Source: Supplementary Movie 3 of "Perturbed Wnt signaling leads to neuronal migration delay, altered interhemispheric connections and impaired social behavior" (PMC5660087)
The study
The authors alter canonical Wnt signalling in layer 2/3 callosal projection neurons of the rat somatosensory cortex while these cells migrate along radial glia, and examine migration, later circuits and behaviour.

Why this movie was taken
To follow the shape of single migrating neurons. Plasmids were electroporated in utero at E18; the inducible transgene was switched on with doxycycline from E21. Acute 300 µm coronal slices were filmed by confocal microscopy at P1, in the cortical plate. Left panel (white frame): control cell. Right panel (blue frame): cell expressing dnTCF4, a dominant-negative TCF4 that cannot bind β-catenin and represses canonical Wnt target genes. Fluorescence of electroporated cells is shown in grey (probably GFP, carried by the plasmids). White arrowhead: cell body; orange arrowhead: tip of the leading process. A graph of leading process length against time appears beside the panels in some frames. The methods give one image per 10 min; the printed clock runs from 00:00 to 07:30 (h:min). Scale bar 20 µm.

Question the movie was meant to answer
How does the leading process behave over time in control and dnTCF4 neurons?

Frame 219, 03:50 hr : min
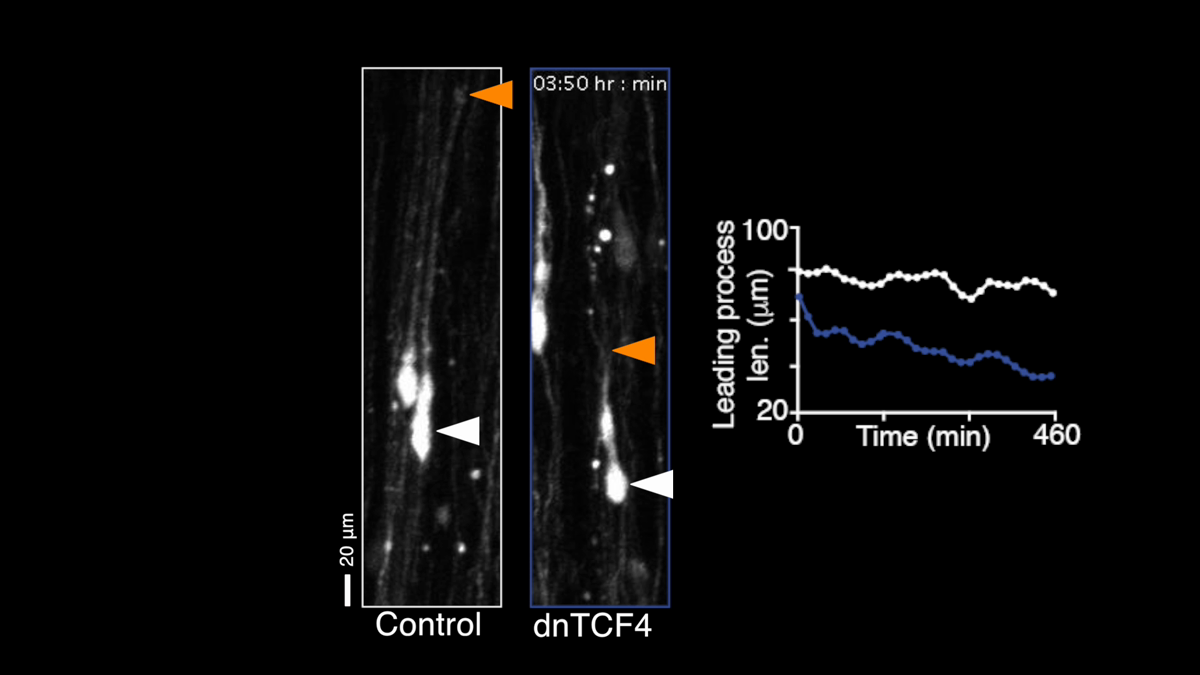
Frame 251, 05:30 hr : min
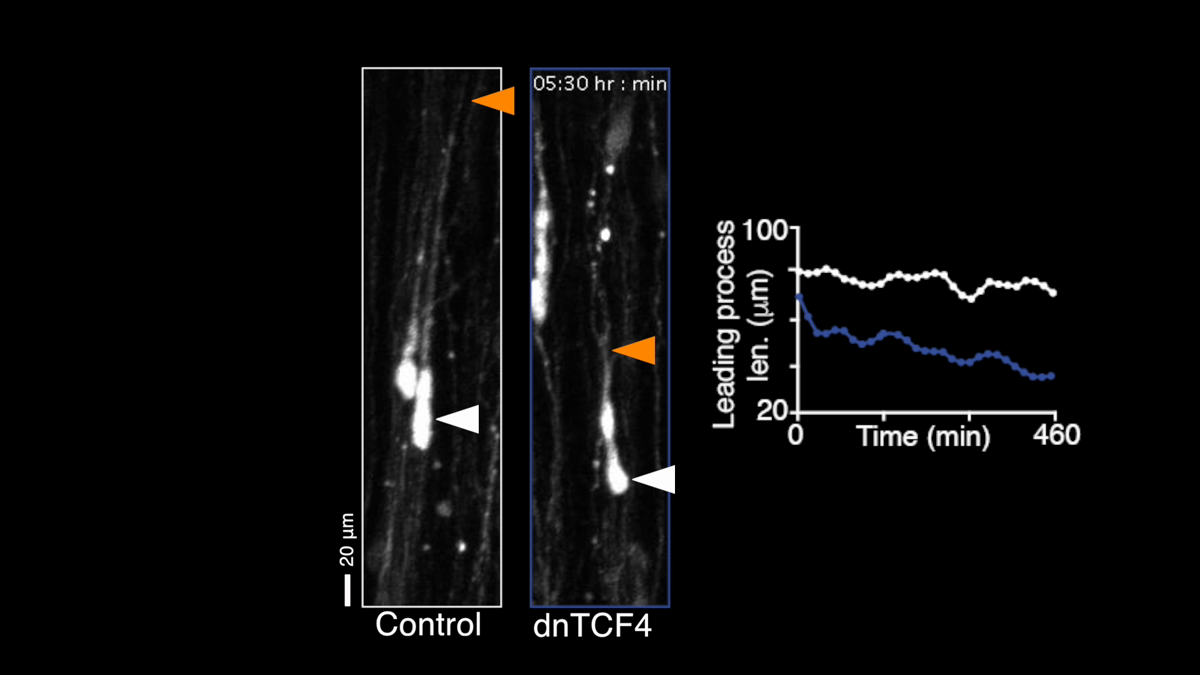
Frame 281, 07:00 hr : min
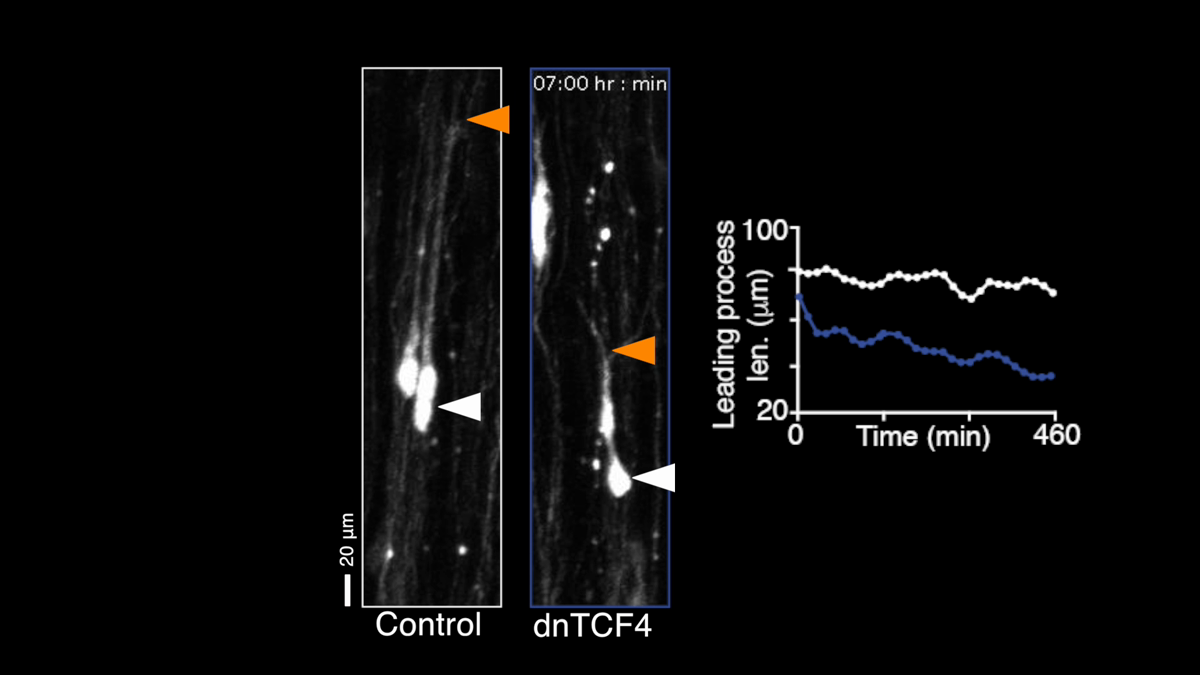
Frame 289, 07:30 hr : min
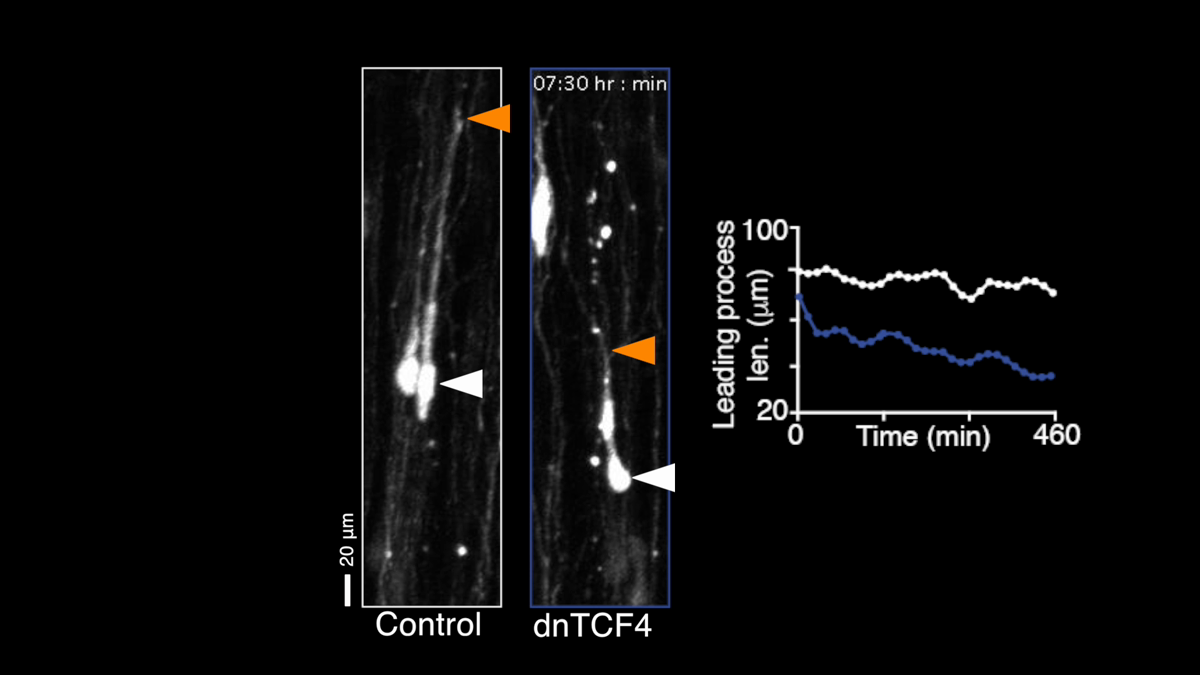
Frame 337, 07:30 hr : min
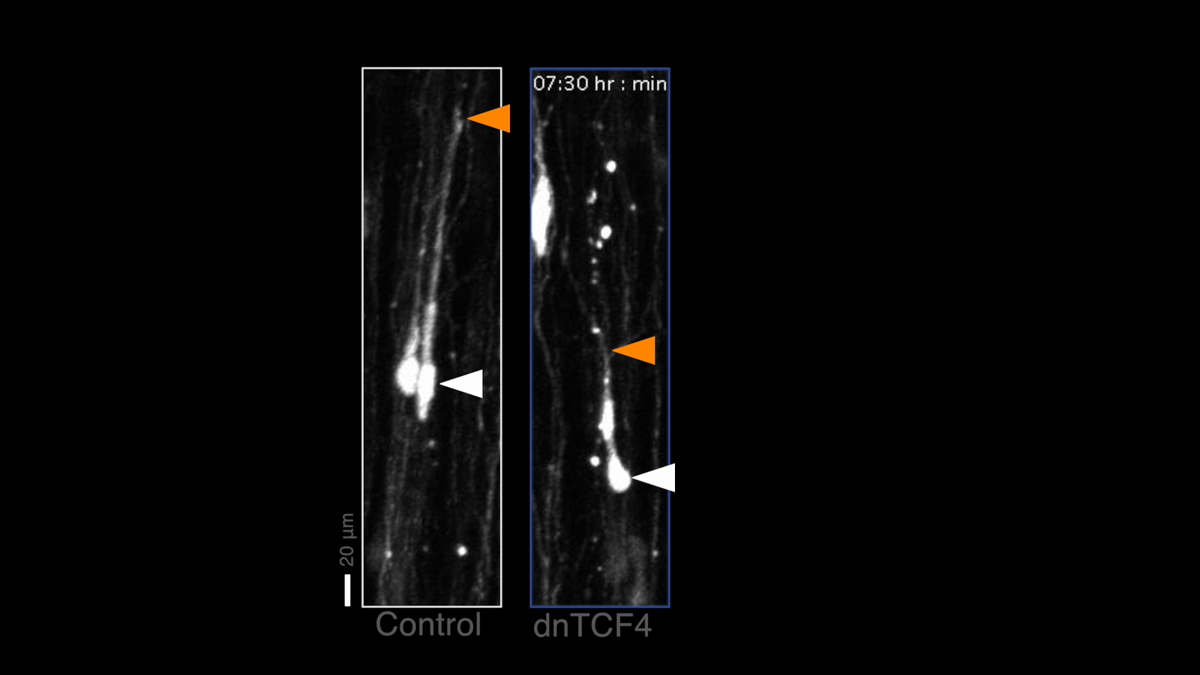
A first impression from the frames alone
DnTCF4 neuron stays a two-part dumbbell for nearly 4 h: the swelling is formed but the soma does not follow into it. Seen: from about 03:40 the rounded soma and the swelling are joined by a narrow neck. The swelling holds almost the same place until 07:30 and the soma creeps only a few micrometres. The control soma merged with its swelling in roughly 20 min (00:20-00:40), and the bright neighbour in the same slice repeatedly formed and filled a swelling. Established: a swelling that forms without the nucleus following is typical of failed nucleus-centrosome coupling or weak rear contraction. Inference: this cell may have a late nucleokinesis arrest as well as poor tip extension. That qualifies my earlier view that somal pulling is relatively spared. The arrest follows hours of tip immobility, so it could be secondary to lost traction.

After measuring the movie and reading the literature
Wnt-blocked neuron stalls mid-step as a dumbbell
In one of five Wnt-blocked rat cortical neurons examined, a bulge formed ahead of the cell body and the two-part shape lasted at least four hours while the body crept only about 8 µm; long pauses of such cells are already counted by the authors, and the cause of the shape is untested.

First, what could not be tested: no nuclear, centrosomal or myosin label exists in these movies, and the long dumbbell is 1 of 5 dnTCF4 cells looked at, against 0 of 3 control cells. Neither cause nor genotype dependence is shown.

A migrating cortical neuron moves in two beats: a swelling forms in the leading process, then the cell body moves into it. The first reader noted that the marked dnTCF4 neuron seems stuck between the beats.

The pixels bear this out for that cell. At 1.6 px/µm and 46 evenly clocked images, a bright swelling is in place by about 02:20-02:40 and then stays mostly within 2 µm. The soma's rear edge advanced 31 µm in the first 140 min but only 7.5-9 µm between 03:30 and 07:30. Debris hardly moved, so drift is not the cause. The shape lasted at least four hours, end not seen. It was not inert: the swelling enlarged, the soma shrank (saturated, approximate) and the gap closed slowly from ~43 to ~31 µm.

The contrast with control is weaker than stated. The control dumbbell exists in the first image, so 20 min is a lower bound. That cell then makes a slower second step with a neck for about an hour, and advances only 17.5 µm in 210-400 min. Another control-panel cell moves ~15 µm in six hours. The bright neighbour in the dnTCF4 panel is lobed for about two hours, yet fills its swelling and travels 147 µm. Movies 1, 2 and 4 give no second clear example, though dnTCF4 cells there do pause.

The source paper already plots more dnTCF4 cells stationary for at least 100 min, links pauses to leading-process inversion, and shows looser apposition to radial fibres with C-Kit rescue. It prints this cell in Fig. 2a with contrast that hides the neck. Supplementary figures were read only as caption passages, not viewed.

The best reading is a long pause caught mid-step. Poor grip is a possible inferred cause: blocking cadherins stalls the nucleus elsewhere. Failed contraction also leaves a nucleus behind, so the shape alone does not choose. The argument from earlier tip immobility is unsafe: the tip arrow is fixed at one row, Fig. 2a puts the tip elsewhere, and plotted lengths do not match the arrows.

What is left as new is the description of one paused cell's shape. Swelling lifetime in many labelled dnTCF4, control and C-Kit-rescued cells would decide whether it matters.

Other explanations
Within the pause account, chance pausing unrelated to dnTCF4 (~0.35) and pausing favoured by poor glial attachment (~0.4) cannot be separated with one cell. Other rivals:
1. Primary nucleus-centrosome uncoupling or weak rear contraction from loss of TCF-dependent transcription (~0.07). For: shape. Against: no organelle marker; the same soma moved 44 µm in the first 3.5 h; the gap is still closing slowly; 4 of 5 dnTCF4 cells lack the shape.
2. Nucleus already in the front swelling (~0.06). For: swelling grows while the rear shrinks. Against: rear lobe stays wider and rounder.
3. Two overlapping cells (~0.06). For: in Movie 1 an apparent swelling separates as another cell. Against: here it grows in place on a continuous process.
4. Early differentiation or phototoxic decline (~0.06). For: branching near the tip, debris. Against: no fragmentation; neighbour healthy.

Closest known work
Nearest: PMC5660087 (source, opened): the same cell and more pausing with dnTCF4; what is left as new is only the description that this one pause occurs in a two-part shape.
PMC4920171 (passages opened): dominant-negative cadherin stalls centrosome and nucleus while leading processes stay long; cadherin adhesion as traction. Same: adhesion loss stalls the soma. Differs: organelle labels, long process, not a TCF block.
PMC5532600 (review, passages opened): dilation precedes the nucleus; blebbistatin or myosin IIB knockdown blocks the nucleus but not the centrosome. Same kind of dissociation, different cause.
PMC8243374 (passages opened): BAF loss, WNT-dependent migration defect, shorter leading process, less glial contact; no live dumbbell in the passages returned.
PMC3904877 (passages opened): L1 knockdown, slow locomotion, long undulated processes.
PMC8353494 (abstract only, not opened): CAMDI turnover and dilation.

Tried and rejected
Checked and rejected: panel drift (bead fixed), repeated or skipped images (46 even steps), arrow overlap (columns restricted). Focus was judged by eye only. Automated neck finding in the control is unreliable after ~160 min (cell touches its neighbour, saturation); the control's rear-edge value may include the neighbour's edge, but the lower cell sets that edge. Saturation rules out intensity-based mass. The white-arrow value for the last dnTCF4 frame (302) in a check is contaminated and unused. The left control neighbour has a one-off position jump at 300 min (segmentation merge). The front body of the Movie 1 reporter cell was rejected as a second dumbbell because it separates as another cell.

